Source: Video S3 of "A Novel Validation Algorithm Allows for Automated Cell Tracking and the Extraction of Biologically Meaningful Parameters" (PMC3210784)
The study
The authors film unstained cells in culture dishes with an automated microscope and develop software that detects each cell, follows it through successive images and checks the resulting tracks. They also make hand-corrected reference data sets against which tracking methods can be tested.

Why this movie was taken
It is the phase contrast version of reference data set B, which was recorded in two contrast modes (phase contrast and oblique illumination). It shows adult stem cells from the exocrine pancreas of the rat, passage 39, in a polystyrene dish in medium with 10% serum, at 37°C and 5% CO2. No drug or other treatment is described. There is no label or dye: grey values are phase contrast only, and thicker, more rounded cell bodies look brighter. Single panel, 4x objective, one image every 10 min for about 66.5 h. The original images were 1376 x 1038 pixels at 1.6 µm per pixel; this file is 800 x 600, so about 2.75 µm per pixel if the whole field is kept. No clock or scale bar is visible in the frames seen.

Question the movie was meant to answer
How do the individual cells and the population as a whole behave over time, and can each cell be followed from image to image?

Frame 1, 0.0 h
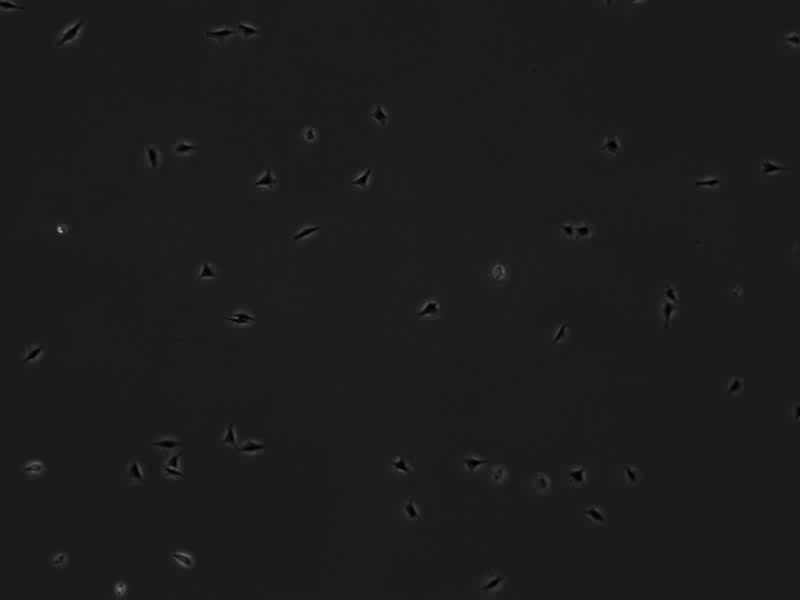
These are adult stem cells from rat exocrine pancreas, a line that still proliferates at passage 39 and so is probably well adapted to plastic. In other adherent mesenchymal-like cells, integrins grip serum proteins adsorbed to the polystyrene, actin pushes out a leading edge, and myosin pulls the rear along. Growth factors in serum support both this crawling and the cell cycle, and a cell usually rounds up to divide, then respreads as two daughters. With no drug and no imposed gradient, the movie follows the cells' own migration, division and death, and asks whether each identity and lineage can be kept through them.

The culture now is very sparse: roughly 45 to 50 cells share about 3.6 mm², so most have open substrate around them and few contacts to restrain movement. Most have already attached and polarised, appearing as dark spindles or triangles with drawn-out tips, some around 70 µm long. A minority are rounder with bright rims, so they are thicker and less spread; they could be still settling, entering mitosis or dying, and one frame cannot decide. A few cells lie in close pairs, perhaps recent sisters or chance neighbours. Movement and division cannot be judged yet.

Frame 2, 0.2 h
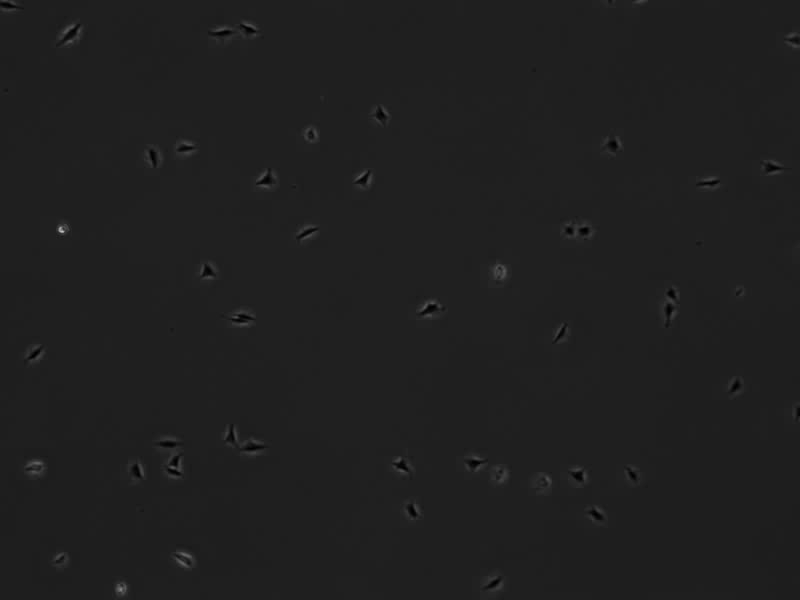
Over these ten minutes the cells mainly hold their adhesions and remodel their edges, with no clear division or death. Nearly every cell keeps its place and shape, and a shared displacement of about 2 µm across the whole field is more likely stage drift than crawling. The clearest change is in the spindle-to-triangular cell near the centre, which shows a short, thin tip about 10 µm long ahead of its broad end while its body stays put. That fits actin-driven protrusion running ahead of body movement, which would need myosin contraction and release of rear adhesions to follow. It is weak evidence, because compression of the first image could hide a faint process that was already there.

The small, bright round cell at left remains rounded. Mitosis, poor attachment and dying are all still possible, because in many mammalian cultures mitotic rounding outlasts ten minutes. Steps this short compared with the spacing between cells make identity easy to carry from one image to the next, at least while the culture is sparse.

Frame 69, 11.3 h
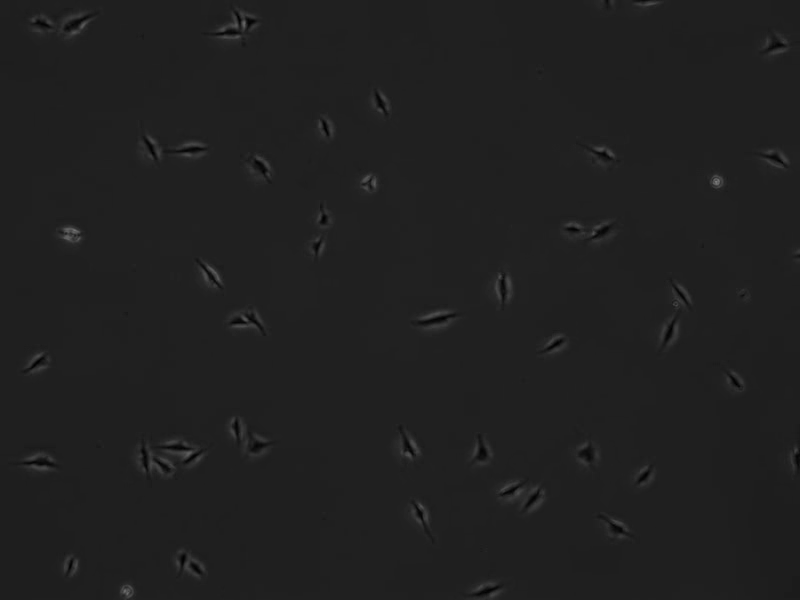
Over these eleven hours the cells settle: most flatten and lengthen while crawling little, and only a few enter mitosis. The central cell tries to divide and fails. It becomes a bright sphere at 4.5 h, elongates and pinches into two joined lobes by 5.2-5.8 h, but the lobes merge again by about 6.2 h and a single spindle roughly 140 µm long re-extends. This fits a cleavage furrow that formed and then regressed, probably leaving one cell with two nuclei and doubled DNA, although nuclei cannot be seen here. The small bright cell at left, left open earlier, spreads gradually without splitting, which favours late attachment. Several other initially thick cells likewise become spindles, probably as integrin adhesions mature and actin-driven processes gain a hold.

Completed division looks different: one spindle in the upper-left interior is a compact bright sphere near 6 h, and two small cells lie there by 8 h, still close but elongating by 11 h. A bottom-left cell also becomes a pair, probably by division. At upper right a spindle has stayed round since about 4 h, far too long for ordinary mitosis, suggesting arrest, detachment or death.

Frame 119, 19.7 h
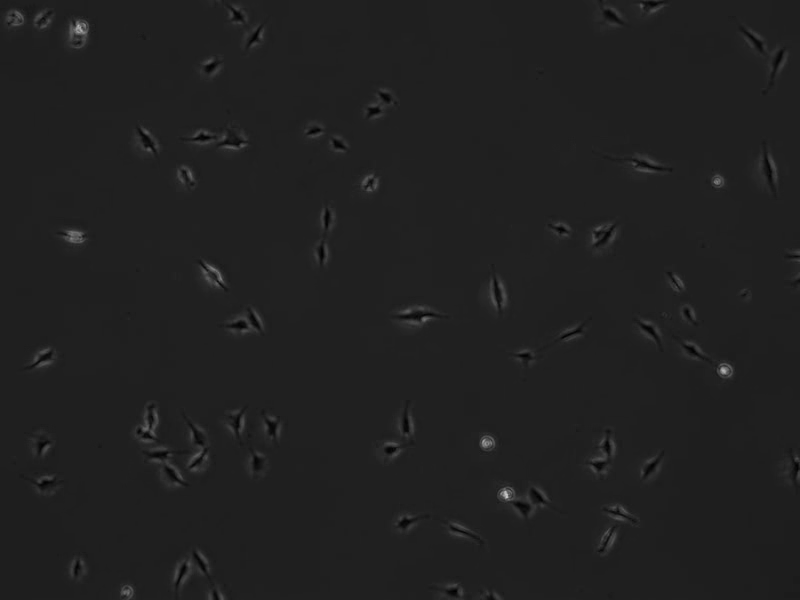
The population has moved from settling into rapid proliferation, rising from roughly 55 to 75 cells. Divisions are few until about 14 h, then many follow across the field, between neighbours that do not touch. This suggests partial synchrony, probably because cells re-entered the cycle together after plating and serum exposure, rather than a local cue.

The spindle right of centre shows the sequence: it pulls in its processes by 15.5 h, is a bright sphere at 16.8 h and two daughters by 18.3 h. In other cells, mitotic rounding dismantles adhesions and tightens cortical actomyosin, then a contractile ring splits the cell. Here the daughters soon respread; by 19.7 h this pair is moving apart. One upper-central spindle becomes a pair within 1.5 h, so its mitosis was brief. Several bright spheres remain, two newly rounded in the lower right half and probably in mitosis.

The long-rounded upper-right cell has still neither divided nor respread, strengthening arrest or death.

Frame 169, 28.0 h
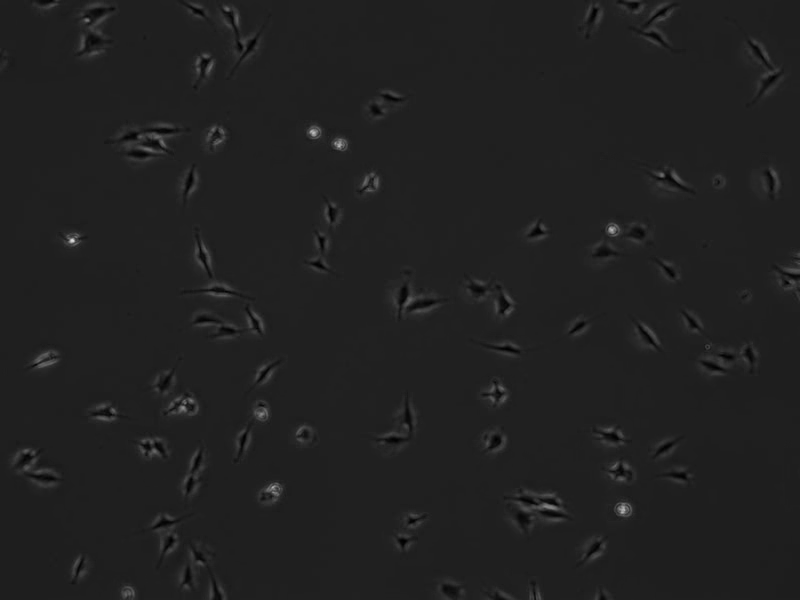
The population keeps multiplying, from about 75 to roughly 105 cells, with divisions spread over the whole interval. Any synchrony after plating is therefore loosening. The spheres in the lower right half at 19.7 h gave daughters by 21 h, confirming mitosis there. The central spindle is a sphere at 21 h and two joined bodies at 22.5 h, and its daughters elongate while still touching. Its earlier cleavage had regressed, so this time the same cell has succeeded. A lower-central cell rounds by 26.7 h and is two small cells by 28 h.

Two neighbouring small upper-central cells, possibly sisters, have both rounded by 28 h. If they divide, inherited cycle timing could explain the match.

Crawling stays modest, so daughters often remain near each other. Local groups form, such as the parallel spindles at upper left, probably aligned by contact. Crowding like this makes identities harder to follow.

Two cells decline. The long-rounded upper-right cell loses its bright rim at about 25 h and stays dim, which now favours death over arrest. The small cell at left, which had spread into a spindle, retracts from about 23 h toward a compact bright body with thin remaining processes, suggesting failing adhesion or early death.

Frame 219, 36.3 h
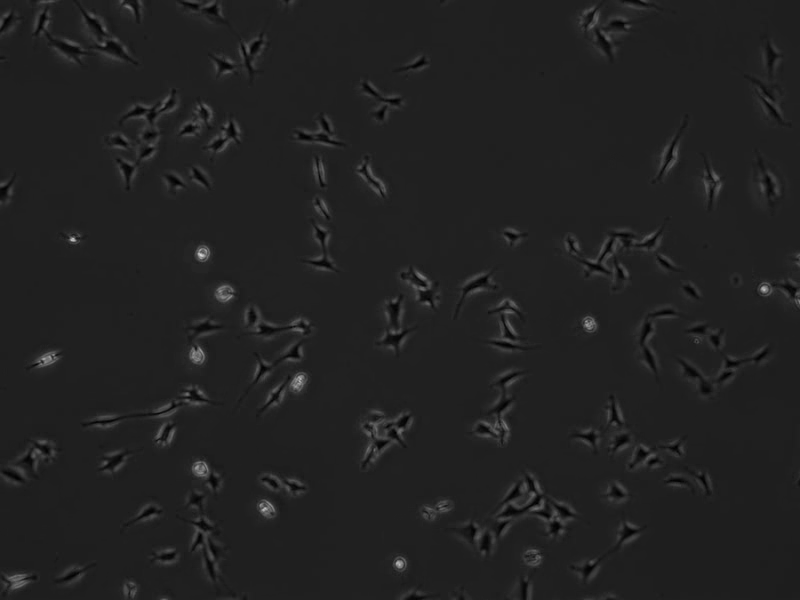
Division is now outpacing dispersal, so the population climbs from about 105 to roughly 160 cells and single cells become small families. The two upper-central spheres each divide by about 28.7 h, some 20 minutes apart, leaving a short chain of small spindles that touch one another. This confirms mitosis and fits inherited timing if they are sisters.

The central pair, born near 22 h, becomes four cells: one sister rounds by 33.2 h and the other by 34.2 h, and both have divided by about 35 h. Their cycle is therefore about 12-13 h and differs between sisters by about an hour. Left of and below them, a pair newly separated near 28 h is already three cells, one of them rounded.

Several left-interior cells round almost together: two neighbouring spindles, unchanged since 28 h, become spheres between 35.0 and 36.3 h. Shared ancestry could explain this, but so could chance.

The upper-left spindles have become a loose colony, and the lower-right cluster opens into a ring, probably by crawling apart while keeping contacts. By contrast, the small bright cell at left shrinks further, to about half its greatest area by 33 h, and neither moves nor divides, which favours death or a cell that cannot hold its adhesions.

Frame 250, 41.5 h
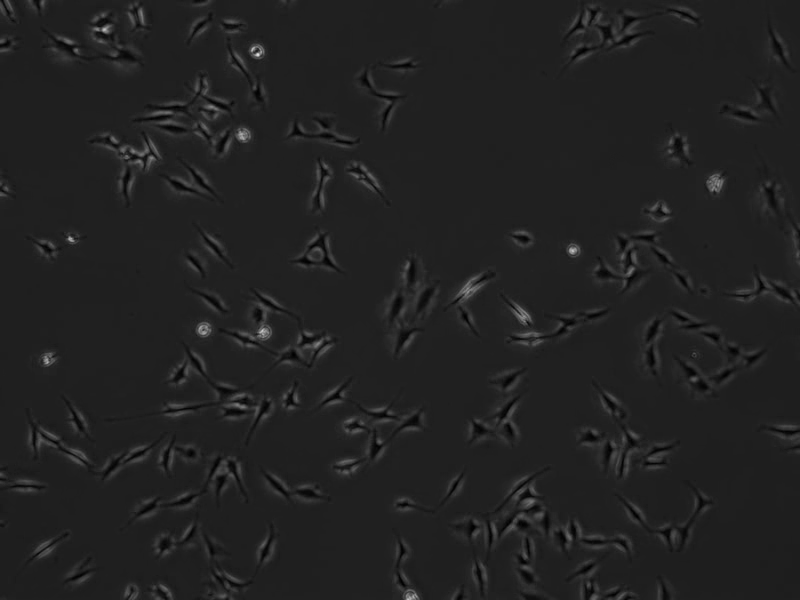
Cells that rounded together now complete mitosis together, and the population rises from about 160 to perhaps 205. In the left interior, most of the spheres present at 36.3 h are paired daughters by 37.2 h, so ordinary mitosis explains that rounding. These daughters elongate over the next hour or two and crawl into a loose network, probably as adhesions and leading edges re-form after cortical contraction relaxes.

The upper-right cluster repeats the pattern: about three neighbours are bright spheres at 38.0 h, and their place is taken by a larger group of spindles by 39.0 h. Two lower-left spheres also split between 39.0 and 39.8 h. Such local bursts favour inherited cycle timing among relatives, though lineage alone could prove it.

The central family of four does not visibly divide, as expected of cells between mitoses. An upper-right spread cell rounds only after 40.7 h, probably entering mitosis. The bright elongated cell at left finally shortens at 41.5 h, but mitosis, retraction and death remain possible.

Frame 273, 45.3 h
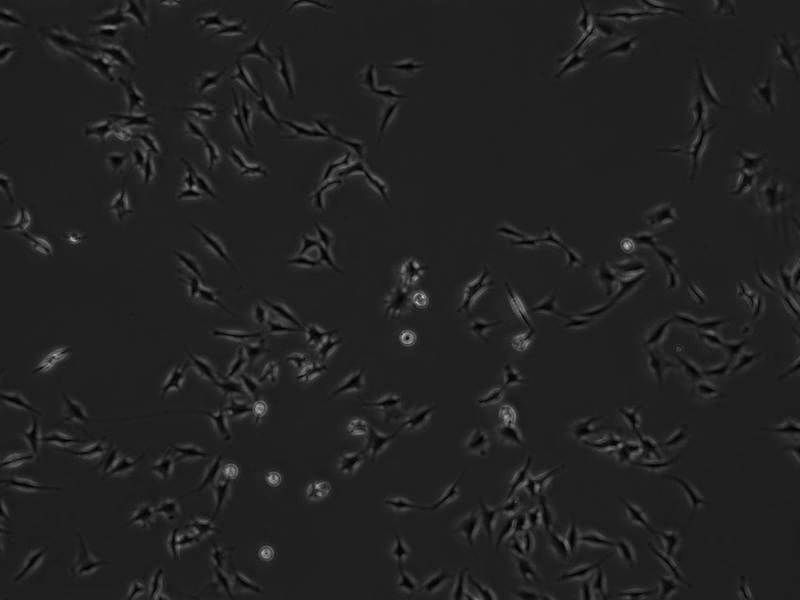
Mitosis runs through one family after another, lifting the population from about 205 to perhaps 245. The central family of four, quiet at 44.0 h, has one sphere by 44.7 h and two by 45.3 h, while a third member is pulling in its edges. These relatives, born near 34-35 h, are therefore ending a cycle of about 10-11 h within an hour of one another, although the fourth is still spread. The touching pair below and left of them rounds almost as tightly, the second cell following the first within 40 minutes. Such matching fits sisters inheriting similar cycle timing, though shared local conditions could contribute.

Mitosis itself is quick: two neighbouring spheres in the lower-right interior at 44.0 h are giving way to smaller cells by 44.7 h, which lengthen as spindles by 45.3 h, probably as adhesions re-form.

The upper-right cell that rounded after 40.7 h is replaced by two smaller cells, supporting mitosis. The bright elongated cell at left becomes fully round by 42.3 h, then by 43.5 h is a two-lobed body whose halves extend in opposite directions without parting. It has therefore probably gone through mitosis, with daughters that stay joined; incomplete cytokinesis is possible.

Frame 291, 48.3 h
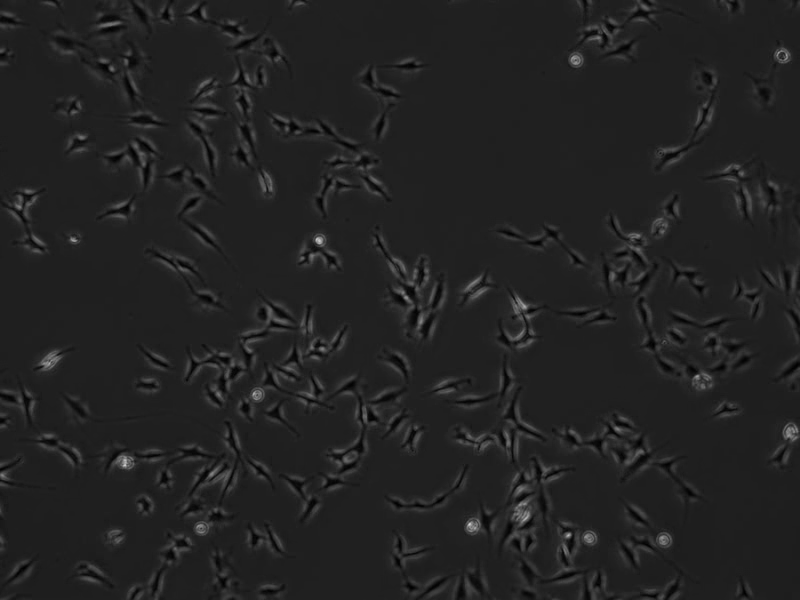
The central family finishes a nearly synchronous round of mitosis, helping lift the population from about 245 to perhaps 295. Its two spheres split by about 45.8 h, a third member rounds and divides by about 46.5 h, and the last cleaves near 47.5 h. The four relatives thus become about eight spindles, now lying in a tight, roughly aligned sheaf. This supports inherited cycle timing with a spread of about 2 h.

A group below and to the left is even tighter: three neighbours are spheres together at 45.8 h, are cleaving at 46.3 h and are paired daughters by 46.7 h. These re-form processes and link into chains and loops within two hours. Ancestry alone cannot explain this match: in the authors' tracked genealogy, two of the three descend from one founder and the third does not. The two joined lower-central cells round about 40 minutes apart. Their contact breaks as the first divides, and by 48.3 h the daughters have rejoined as a curved chain of four, so lost contacts are quickly rebuilt.

New spheres, probably mitotic, now appear mainly at lower right and upper right, in other families. The small bright cell at left still does not divide.

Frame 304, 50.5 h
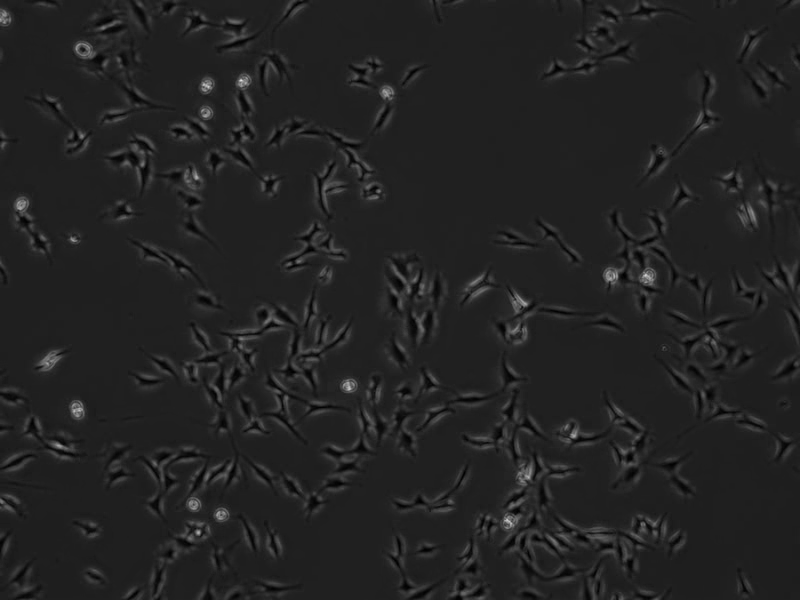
Mitosis is passing from the lower-right and upper-right families to others, taking the population from about 295 to perhaps 320. The lower-right spheres had mostly become daughter pairs by 49.0 h, confirming mitosis, and those daughters elongate into curved, aligned strands, probably guided by contact with neighbours. A newly rounded cell there goes from sphere at 48.7 h to two bodies at 49.3 h, so rounding and cleavage take only about 40 minutes.

New rounding now clusters at upper left, where three neighbours are spheres at 50.5 h, and in a right-interior pair that rounded within about 20 minutes of each other. The small upper-central family is looser: its members round in turn at about 48.7, 49.3 and 50.5 h, so if they are relatives, their cycles have drifted apart by up to two hours.

The central sheaf of eight loosens slightly but shows no new mitosis, as expected in early interphase. The small bright cell at left still neither divides nor moves.

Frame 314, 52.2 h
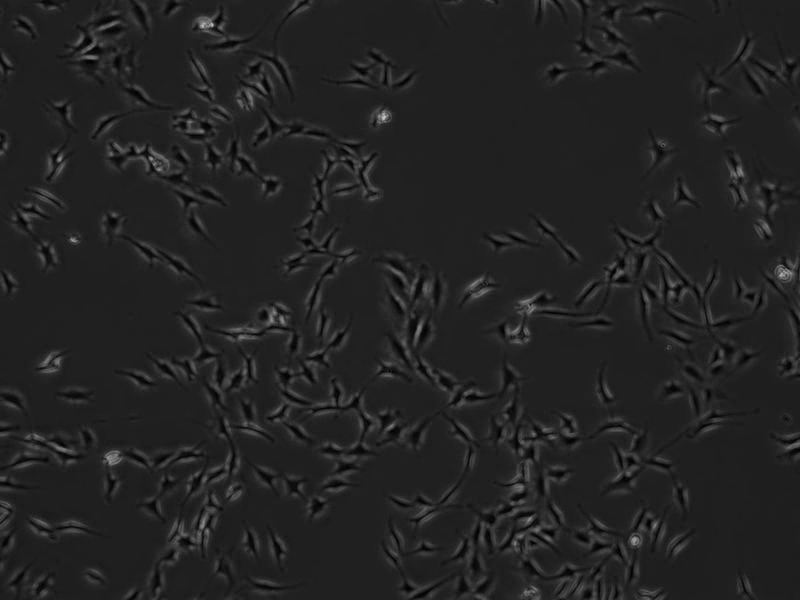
The burst of mitosis now ebbs as rounded cells finish dividing, taking the population from about 320 to perhaps 345. The three upper-left spheres give way to a tight stack of short cells by 51.7 h. Neighbours below and to the left follow, rounding from about 50.8 h and forming a short chain by 52.2 h. Such a lag fits related families with slightly offset cycles, though chance remains possible.

Matched pairs recur: at right, two bright parallel cells are spheres together by 50.8 h and elongating daughters by 51.7 h, while two lower-left spheres both split between 51.0 and 51.3 h. A left-interior cell rounds after 51.3 h and appears cleaved by 52.2 h, so mitosis stays quick. In the upper-central family, another member rounds by 51.8 h, consistent with drifting cycles.

Only a few scattered spheres remain. The undivided central sheaf extends downward toward its neighbours, probably by crawling along contacts. The small bright cell at left remains inactive.

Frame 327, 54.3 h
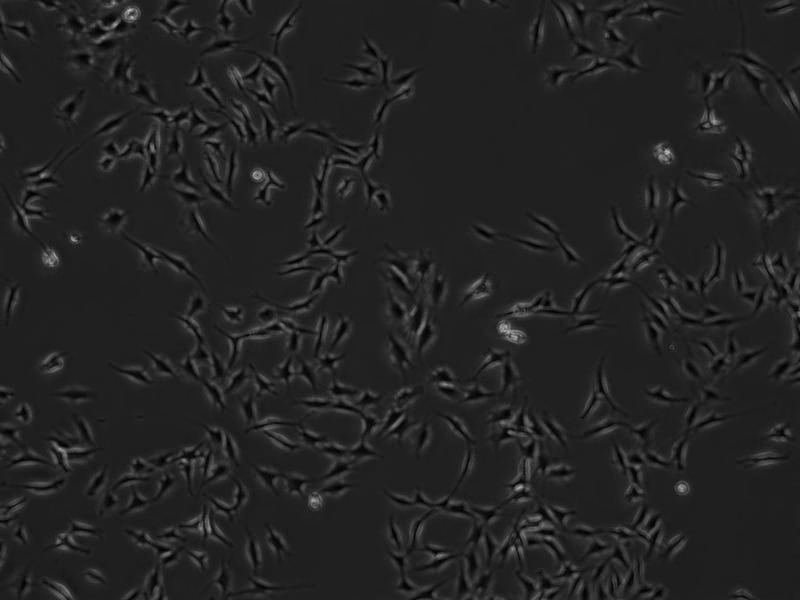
Mitosis rebounds after a lull of less than an hour: another cluster of divisions peaks near 53 h, mostly on the left, before rounding thins out, taking the population from about 345 to perhaps 380.

A spindle at the left interior's edge gives the timing: it is a sphere at 52.5 h, cleaving at 52.8-53.0 h and two daughters with processes by 53.3 h, so regained adhesion follows cleavage within about half an hour. Two upper-right neighbours round about 20 minutes apart, again fitting related cycles. By contrast, a lower-right sphere persists from about 52.5 to 54.3 h without splitting, which suggests delayed mitosis, detachment or death.

In the upper-central family, daughters of the cell rounded at 52.2 h stretch out and bridge the upper group to the chain below, probably by crawling along contacts. Two touching cells right of centre thicken by 54.3 h: one is a sphere, probably in mitosis, while the other is still a bright oval. The central sheaf, about seven hours after its divisions, still shows no rounding.

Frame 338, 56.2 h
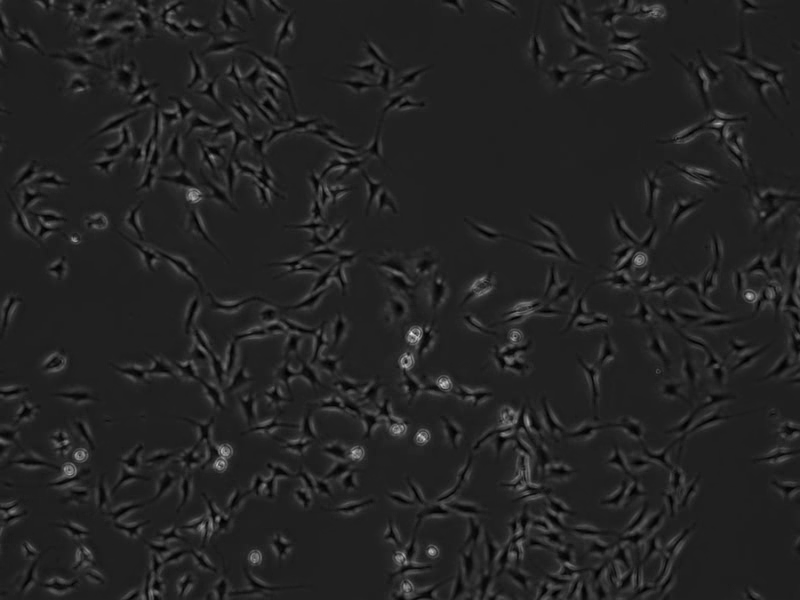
The culture enters another wave of mitosis, now centred on the families below and around the central sheaf, and the population grows from about 380 to perhaps 405. The sheaf itself re-enters division: one spindle retracts by 55.3 h, is a sphere by 55.5 h and is crossed by a bright line at 56.2 h, either a metaphase plate or early cleavage, while a second has rounded below it. Their births near 46-47 h imply a cycle of only about 9-10 h, probably with a short G1. The upper members of the sheaf stay spread.

Below the sheaf, division passes through neighbours. One chain member splits by 54.7 h and two others by about 55.8 h; nearby, a cell rounded at 55.3 h is replaced by smaller bodies as two more spheres appear. This suggests relatives slightly out of phase, though shared conditions could contribute.

The lower-right sphere persists to 55.0 h, then short spindles occupy its place, favouring delayed mitosis over death. The small bright cell at left remains inactive.

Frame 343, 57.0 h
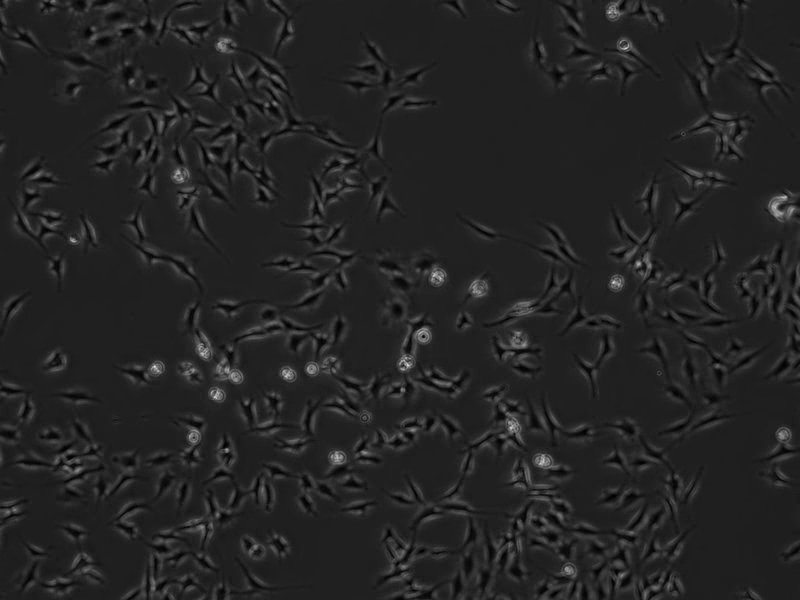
The wave of mitosis sweeps from the families below the central sheaf into their left-hand neighbours, and the population grows from about 405 to perhaps 420. There, all cells were spread at 56.2 h. Two are rounding by 56.3 h, and about eight have rounded by 57.0 h, some already mottled as if cleaving. The match is not simply one family: in the authors' tracked genealogy, three of these cells descend from a single founder, and their births near 45.5-47 h give a cycle of about 10-11 h, but the spheres beside them on the left come from other founders. Different clones are therefore in phase here, either by chance or because shared local conditions help to set the timing.

Below the sheaf, two spheres break into irregular clusters by 56.5 h and then a chain of short cells, so adhesion returns quickly after cleavage. In the sheaf, the first sphere probably divides by about 56.5 h while a neighbour rounds beside it. The second sphere becomes mottled only at 57.0 h, so relatives vary in mitotic duration.

